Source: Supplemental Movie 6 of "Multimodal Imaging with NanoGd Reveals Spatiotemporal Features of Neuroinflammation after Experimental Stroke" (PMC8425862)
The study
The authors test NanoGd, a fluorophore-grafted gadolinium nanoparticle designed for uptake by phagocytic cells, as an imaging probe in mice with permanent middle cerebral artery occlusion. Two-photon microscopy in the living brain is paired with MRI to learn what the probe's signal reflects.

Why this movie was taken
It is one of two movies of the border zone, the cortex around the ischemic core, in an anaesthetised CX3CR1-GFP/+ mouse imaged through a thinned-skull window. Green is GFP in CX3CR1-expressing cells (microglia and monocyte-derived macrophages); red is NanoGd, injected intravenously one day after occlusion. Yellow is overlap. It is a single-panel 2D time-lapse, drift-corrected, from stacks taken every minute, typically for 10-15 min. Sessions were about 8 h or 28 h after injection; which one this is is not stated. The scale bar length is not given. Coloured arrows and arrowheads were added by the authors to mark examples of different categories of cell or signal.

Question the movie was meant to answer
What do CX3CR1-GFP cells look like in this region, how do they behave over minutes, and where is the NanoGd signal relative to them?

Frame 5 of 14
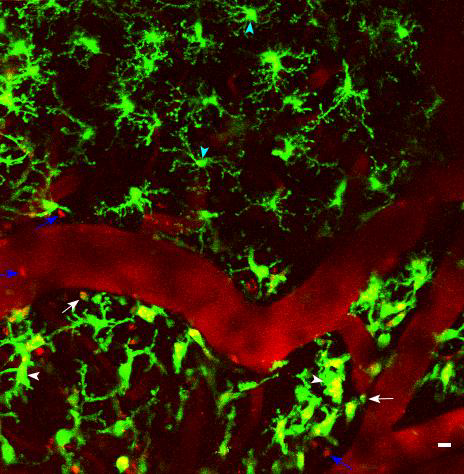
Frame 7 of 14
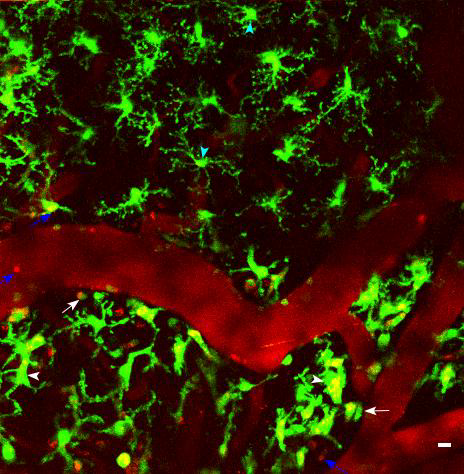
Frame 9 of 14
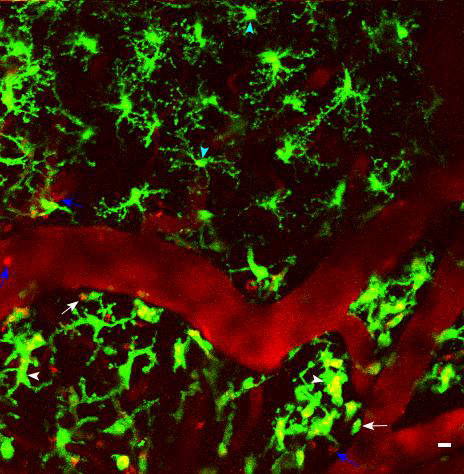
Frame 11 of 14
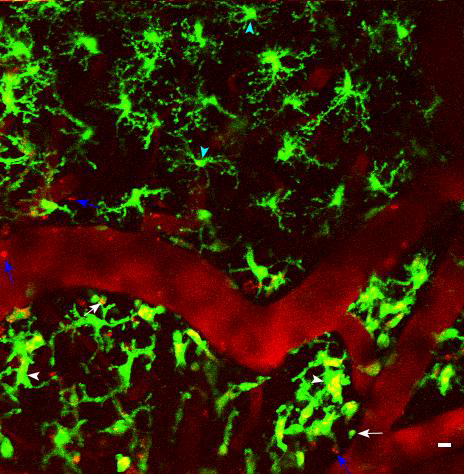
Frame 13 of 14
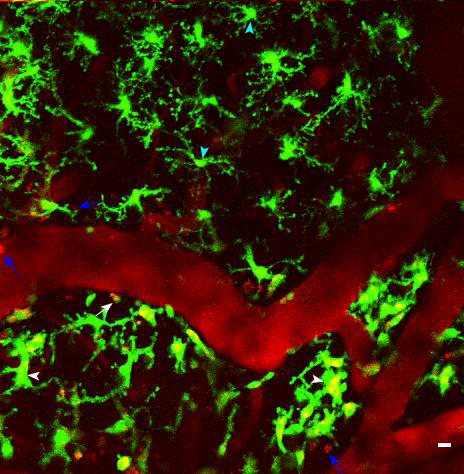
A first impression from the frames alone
A GFP-negative NanoGd body passes from one reactive cell to the next while a fine process seems to follow it. Seen: a compact NanoGd body lies beside the swollen cell, stretches and leaves it. It meets a fine process tip around frame 10, separates, then reaches a neighbour's arm around frame 13, and is mostly outside that arm in frame 14. During frames 8-12 a thin process of the first cell lies along the same path. Inference: a living probe-loaded leukocyte could be inspected by successive phagocytes, a process could be tracking it, or phagocytes could be relaying a probe-bearing fragment. The notes treat the contacts one by one, but the order of contacts along one path is what deserves testing. Chance meetings at different depths remain possible.

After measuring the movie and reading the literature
A probe-loaded migrating cell brushes past microglia after stroke
After a stroke in a mouse, one small cell-sized body full of an injected probe moves past several microglial arms over ten minutes, but this movie does not show that it is handed from cell to cell or chased by one.

The relay and the pursuit are not shown, and two tests they need cannot be run: the movie is 2D, so shared depth is unknown, and no label identifies the cell. The test that could be run did not support pursuit. GFP lies nearer the body's path after it passes than before, by 2.3 px at lags of 1-3 min, but random copies of the path do as well 11.8% of the time, and only 3 of 11 other moving red tracks share the sign.

What is seen is one body. It appears beside the swollen cell at frame 4, moves away, and by frames 13-14 lies at a neighbour's arm. It is bright in the probe channel and low in GFP in 8 of 11 frames. The field is stable to 0.3 px, and an unseeded tracker recovers frames 5-12. Later continuity is less secure: red drops about 70% by frame 10, a faint second spot appears in frame 11 and a broken streak in frame 12, then signal rises.

Two processes border the path. One lengthens about 10 px around passage (timing depends on threshold), then stops while the body travels some 40 px further. The other, the first cell's lower arm, re-extends before the body arrives and already held that corridor in frame 1. Contacts, 9 of 11 frames within 4 px, are marginally above random placement (p=0.03; mean distance p=0.09), for one path picked because it looked interesting. Against my reading, the body's trailing excess is the largest of the 12 tracks and holds at three thresholds, so a local response is not excluded.

The ordinary reading is a migrating leukocyte, plausibly a neutrophil: about 8 um wide and 7 um/min at the Methods field size, nearly double by the stated bar. Comparable red-only movers occur in this movie, Movie 5 and Movie 3 (2 of 5 other movies). Identity is inferred.

The source paper reports GFP-negative, probe-bearing cells in core and border zone, calls them mobile and suggests neutrophils, without analysing contacts. Neumann and colleagues, with labelled neutrophils after stroke, saw minutes-long contacts and microglia extending processes towards passing neutrophils; a similar response is reported after LPS. What would be new, an ordered series of checks along one path, rests on one track no better than chance. The first reader's caution about chance meetings was right.

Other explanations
1. Local process extension toward or after the passing leukocyte (about 15% as the main story). For: P1 lengthens around passage and the trailing excess is positive. Against: p=0.118 and 3 of 11 other tracks positive; P1 stops; P2 extends before arrival and used the corridor in frame 1.
2. Fragment relayed between phagocytes (about 4%). For: red falls about 70% in frames 5-10; yellow overlap in frames 8, 10, 13. Against: body lies mostly outside GFP, no cup is visible, no red left in the first cell's arm, red recovers in frames 13-14. Not directly testable in 2D.
3. Two or more bodies joined by eye across frames 11-12 (about 25%, overlapping the others). For: second spot, streak, intensity dip and recovery. Against: steady direction and plausible steps.
4. Drift, splice or compression artefact: rejected.

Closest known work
PMC5854356 (Neumann et al. 2018; opened, passages read), the nearest: in vivo two-photon after photothrombotic stroke with labelled neutrophils and GFP microglia. Same: leukocytes moving in ischemic parenchyma, contacts lasting minutes, microglia 'extending their processes towards passing neutrophils'. Differs: real neutrophil label and engulfment. Left as new: only a possible order of contacts along one path, unproven here.
PMC7753044 (opened, passages read): after LPS, neutrophils contact microglial processes and nearby processes stretch to the contact point. Differs: injury.
PMC8425862 (source, opened): mobile GFP-negative NanoGd cells; contacts not analysed.
PMC10820749 (abstract only): dying cells handed from Muller glia to microglia in zebrafish retina.
PMC6513908 (abstract only): microglia phagocytosing neutrophils after stroke.

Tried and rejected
Drift and splices. First detection script failed, replaced by checks. Pursuit by tip position at two thresholds: P1 stopping and P2's early presence hold, but P1's growth timing and the P2-body distance are threshold-sensitive. First time-shift control used wrapped frames; redone without wrapping, with random paths and other movers: p=0.118, 3 of 11 others positive. Depth, cell type and causation cannot be tested in this movie. In the repeats field, the final tally (main 1 of 5, Movie 5 1 of 1, Movie 3 1 of 5) is the correct one.

